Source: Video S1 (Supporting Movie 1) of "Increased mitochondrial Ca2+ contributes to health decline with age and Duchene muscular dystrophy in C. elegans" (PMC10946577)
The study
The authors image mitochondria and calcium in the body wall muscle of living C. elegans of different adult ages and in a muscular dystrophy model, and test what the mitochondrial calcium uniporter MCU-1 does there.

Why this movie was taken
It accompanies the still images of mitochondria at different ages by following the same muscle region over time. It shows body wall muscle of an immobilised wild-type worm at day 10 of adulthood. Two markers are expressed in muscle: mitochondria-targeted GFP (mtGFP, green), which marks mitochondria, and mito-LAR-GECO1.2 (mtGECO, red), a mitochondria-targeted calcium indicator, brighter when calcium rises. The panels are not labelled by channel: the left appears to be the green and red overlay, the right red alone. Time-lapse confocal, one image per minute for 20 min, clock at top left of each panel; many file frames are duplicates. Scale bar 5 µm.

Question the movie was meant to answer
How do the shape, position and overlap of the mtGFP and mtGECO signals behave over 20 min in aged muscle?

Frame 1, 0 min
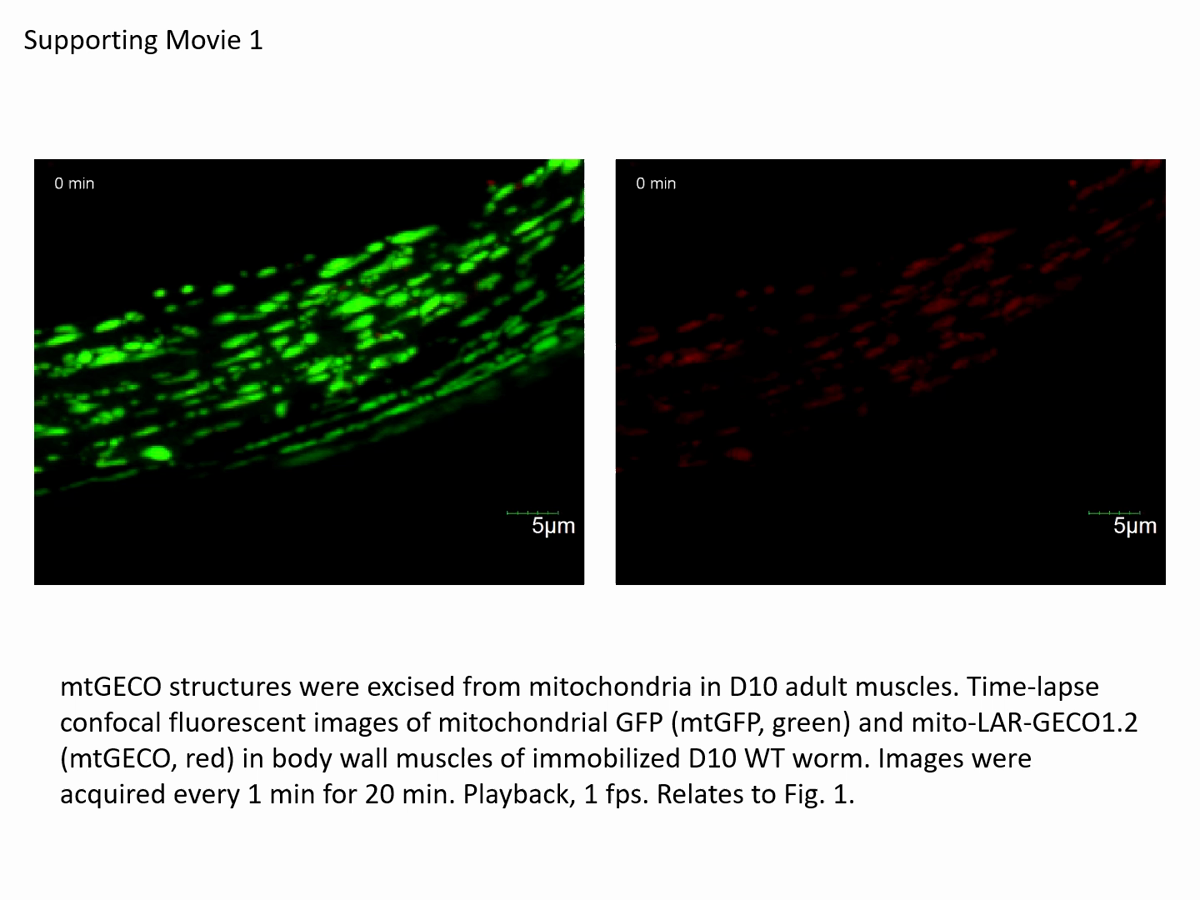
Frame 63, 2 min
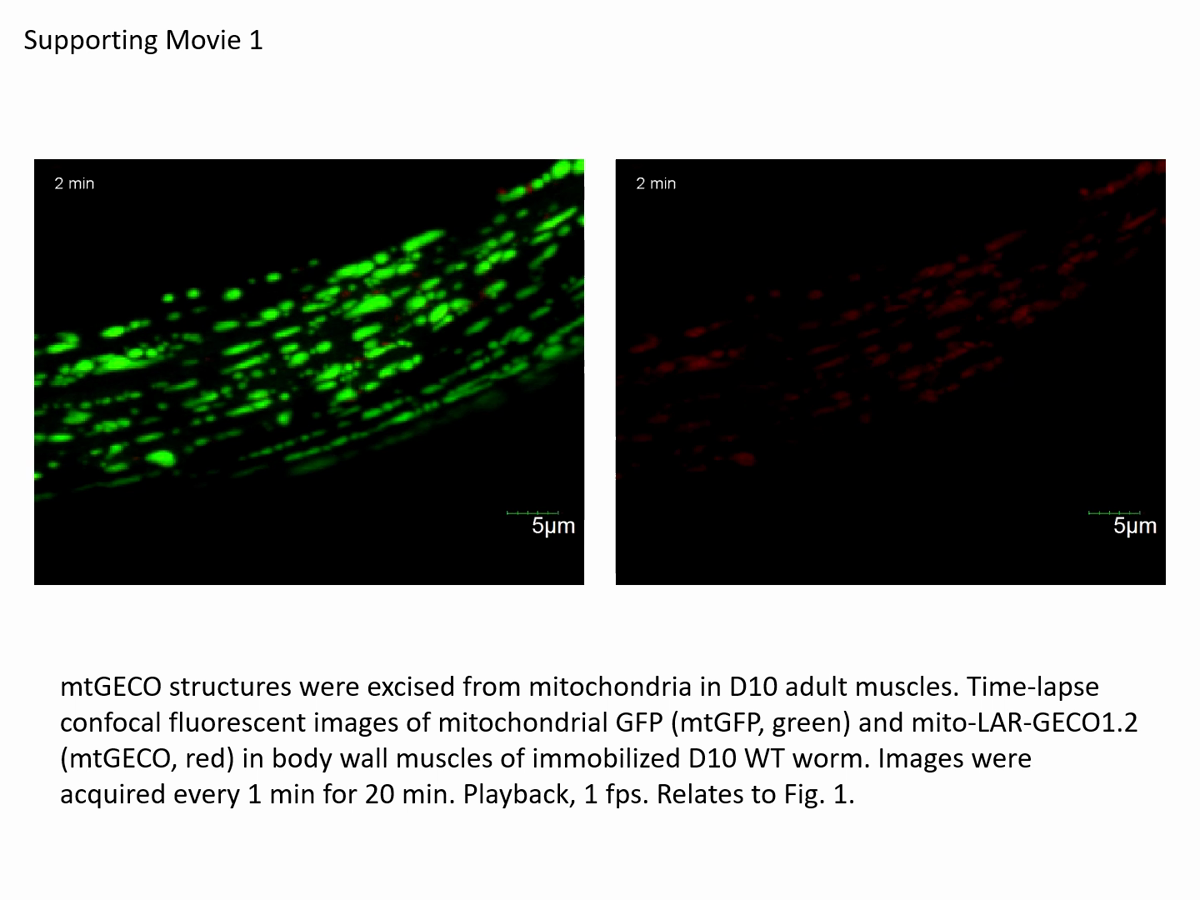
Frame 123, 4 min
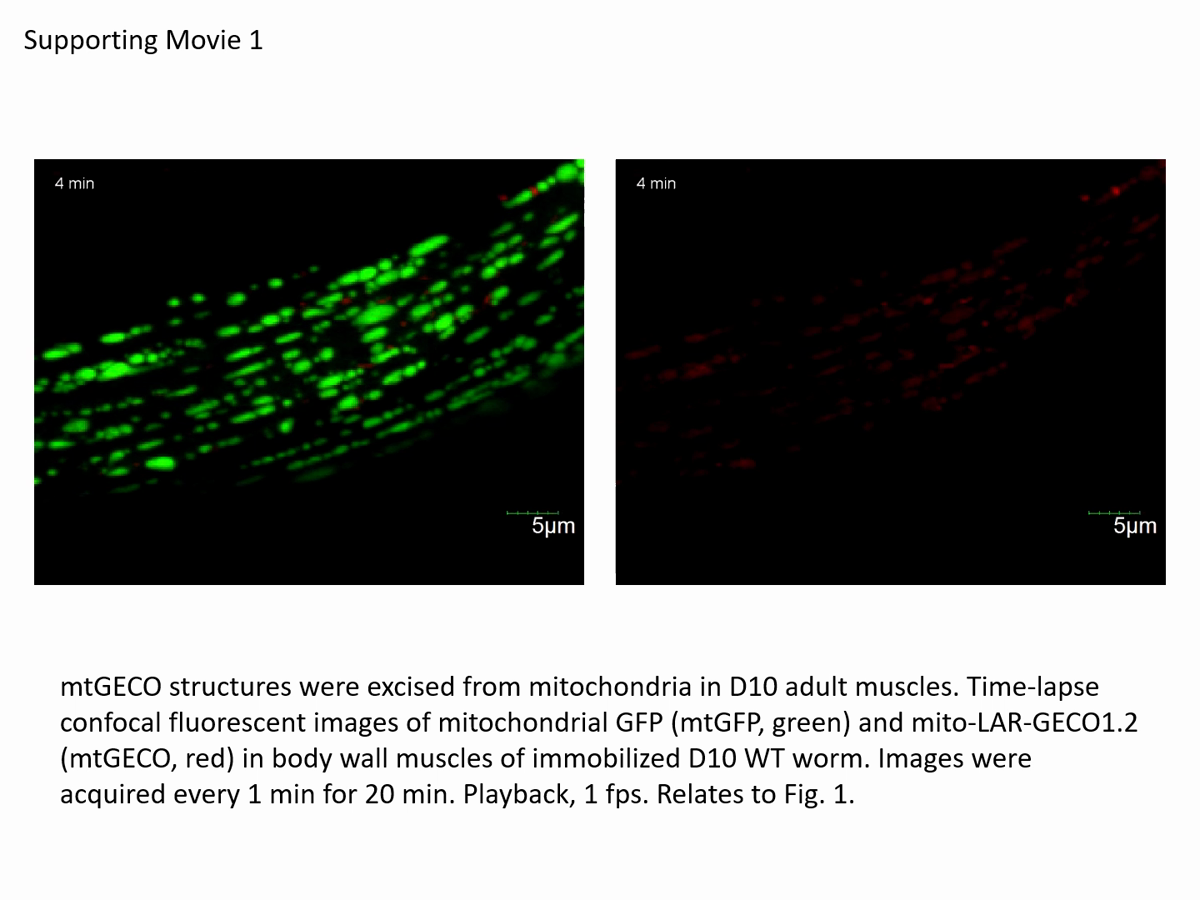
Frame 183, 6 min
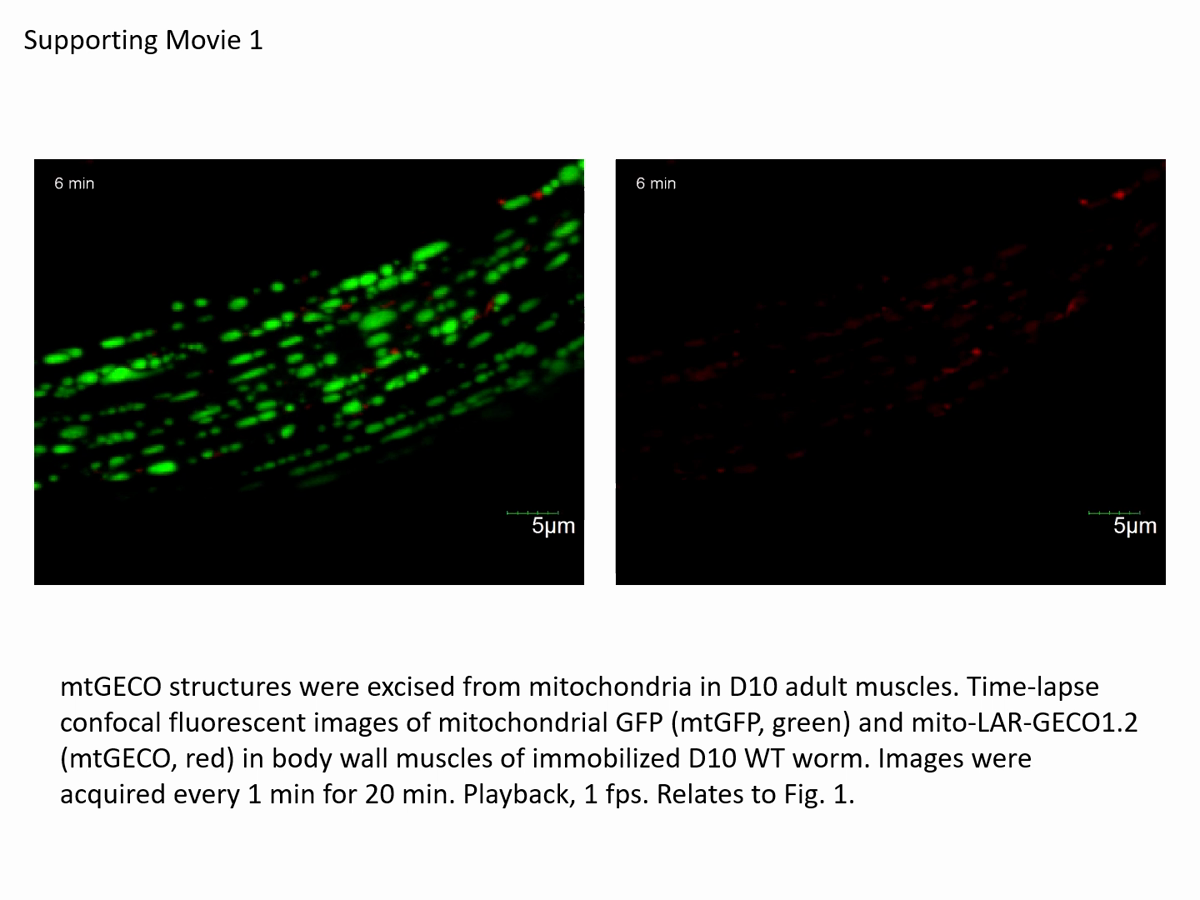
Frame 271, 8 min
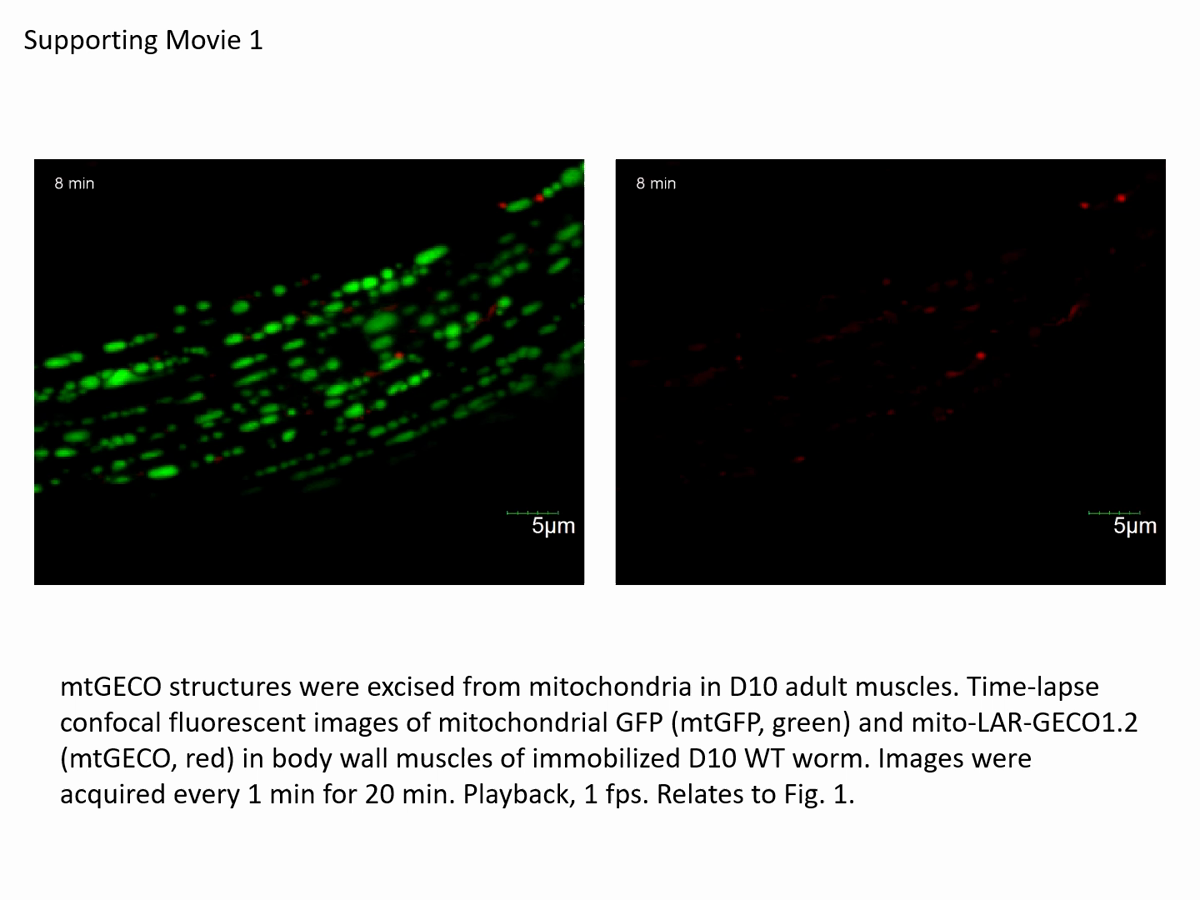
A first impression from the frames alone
MtGECO compartments alternate with mtGFP bodies in one chain, as if a stretch of the mitochondrial thread changed identity in place. Seen: early on the chain is an elongated mtGFP body with beads and a thread beside them, and mtGECO marks only its end. By 4 to 8 min an mtGECO-rich, mtGFP-poor compartment occupies the link between oval and beads and then rounds up, giving an alternating series that lasts to 20 min. Inference: a segment of a constricting thread may have been sealed off and lost or quenched its GFP where it lay, rather than budding sideways. A vesicle already lodged in the gap and moving into focus would look similar.

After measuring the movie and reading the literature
Red-only compartment in mitochondrial row started green-poor
In one row of mitochondria in an old worm's muscle, a red calcium-sensor compartment between green mitochondria brightens three- to fourfold, but its spot had little green from the first image, so the movie does not show a piece of mitochondrion changing from green to red in place.

Limits first: this is one chain in one worm, in one focal plane at one-minute steps, with no lysosome or membrane marker. What the compartment is, and why it brightens, cannot be tested here.

The first reader saw a row in which green mitochondrial bodies alternate with red-only compartments, and asked whether a piece of mitochondrial thread changed identity where it lay. The row is real from about 4 to 20 min. The red wedge brightens from 50 to 192 grey levels by 8 min and rounds up; the end punctum rises from 83 to 224 by 12 min.

The change of identity is not seen. In the first image the link holds 10 grey levels of green between neighbours near 240, whereas a joined link in the same chain stays bright. The link is poor in green, not proven empty: 12 to 33 levels are seen in the first minutes where a blur model predicts 0 to 16, so a small later loss is possible. Nor does mtGECO begin only at the chain's end: the red-only panel shows it in oval, link and beads at the start. What changes is contrast. Red in the green mitochondria fades, from 20,176 to 162 in the chain by 11 min, while the green-poor compartment brightens.

Other red-only puncta agree only in part. Of 13 tracked, 6 had at most a tenth of the local green when first clearly red, 6 had 0.10 to 0.23, and 1 had 0.37; none was near a filled mitochondrion. Only 5 of 13 were clearly red at 0 min, so the rest could have arrived or come into focus later. Four had a falling green ratio; two of five that began greener moved from over or beside a green body to standing clear, which suits the authors' word 'excised' but does not exclude quenching. Red-only puncta were not found between green bodies more often than random points.

The best reading is a mitophagic or lysosomal compartment made before filming, with GFP quenched and the calcium probe persisting. That the wedge was green-poor at the start is seen; that it is lysosomal is inferred from the paper's LGG-1 and LMP-1 images. The source paper already describes mtGECO-only dots adjacent or connected to mitochondria, proposes GFP quenching and cites this movie; its D10 figures show such bodies. No other movie has mtGFP. A conversion before filming remains possible, but is not evidenced. Low interest.

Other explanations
1) A thread segment loses or quenches GFP in place during the movie. Against: the wedge site was about 4% of its neighbours at 0 min. For: residual green of 12-33 exceeds modelled spill-over and drops to 2-6 by 17-20 min, so a small late loss is possible; elsewhere 4 of 13 puncta had ratios that fell (0.37 to 0.22, 0.28 to 0.11, 0.23 to 0.10 and 0.18 to 0.09). About 8% for the wedge within the movie; perhaps 25% that it happened before filming, untested.
2) Vesicle moving into focus. For: large early drift, single plane, and 8 of 13 puncta not clearly red at 0 min. Against: end punctum width is nearly steady (5.9/5.2 to 5.6/4.4 px) while amplitude rises 2.7-fold. About 35% as a contributor to brightening.
3) Probe moves from neighbours into the wedge. For: neighbours lose red as puncta gain. Against: red fades in GFP-positive mitochondria across the field; the GFP-positive pool loses about 537,000 units and the red-only pool gains about 44,000 from 0 to 14 min. Not testable for the chain. About 20%.
4) Chance alignment. Red-only puncta were flanked by GFP bodies in 46%, 17% and 21% at 8, 11 and 14 min, against 41%, 39% and 31% of random GFP-poor points (12-14 puncta). No sign of a preference for links; the chain is a selected example and chance is not excluded.
5) Misregistration: unlikely, offset 0.7 px.

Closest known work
Nearest: PMC10946577 (opened; source): same structures, same proposed GFP quenching, lysosome overlap, and this movie cited for their isolation. Left over: only that this chain's compartment was GFP-poor at the first image and brightened afterwards, a detail of a reported structure.
PMC13510160 (opened, passages; same reporter strain ATU3301): mitochondrial calcium rises when pdr-1 or lgg-1 is silenced; passages read do not follow red-only puncta in time.
PMC10472865 (opened, passages): red-only dots of an mCherry-EGFP mitochondrial reporter read as acidic mitophagy bodies; different cells and probe.
PMC7616637 (opened, passages): lysosomes take up herniating inner membrane, and a tandem probe keeps mCherry and loses GFP; those vesicles lack matrix.
PMC3969280 (abstract only): age-related fragmentation of C. elegans muscle mitochondria.
PMC12215465 (abstract only): stable tubule constrictions in yeast.

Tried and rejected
Tracking at 21 time points; line profiles; back-tracking of 13 red-only puncta; fits for focus and rounding; flank test, negative and small; other movies, no mtGFP.
Withdrawn: my earlier statement that blur from the neighbours can explain the wedge's green. The blur model predicts less than is seen. Also withdrawn: that all 13 puncta tell the same story. Starting green was above 25 grey levels in 5 of 13 (82, 36, 33, 57, 29) and later 22 or less in all five, while field green also faded; two of these, at (403,365) and (374,421), first lie over or beside a GFP body and later stand clear, which fits excision or separation of overlapping objects, but partial quenching is not excluded. Six of 13 had red of 10 or less at 0 min, so their early tracks may follow empty background. Late local ratios rise in several puncta (end punctum 0.08 to 0.57) as neighbours fade, so late ratios are not used. Back-tracking is approximate. My first crops missed the chain.

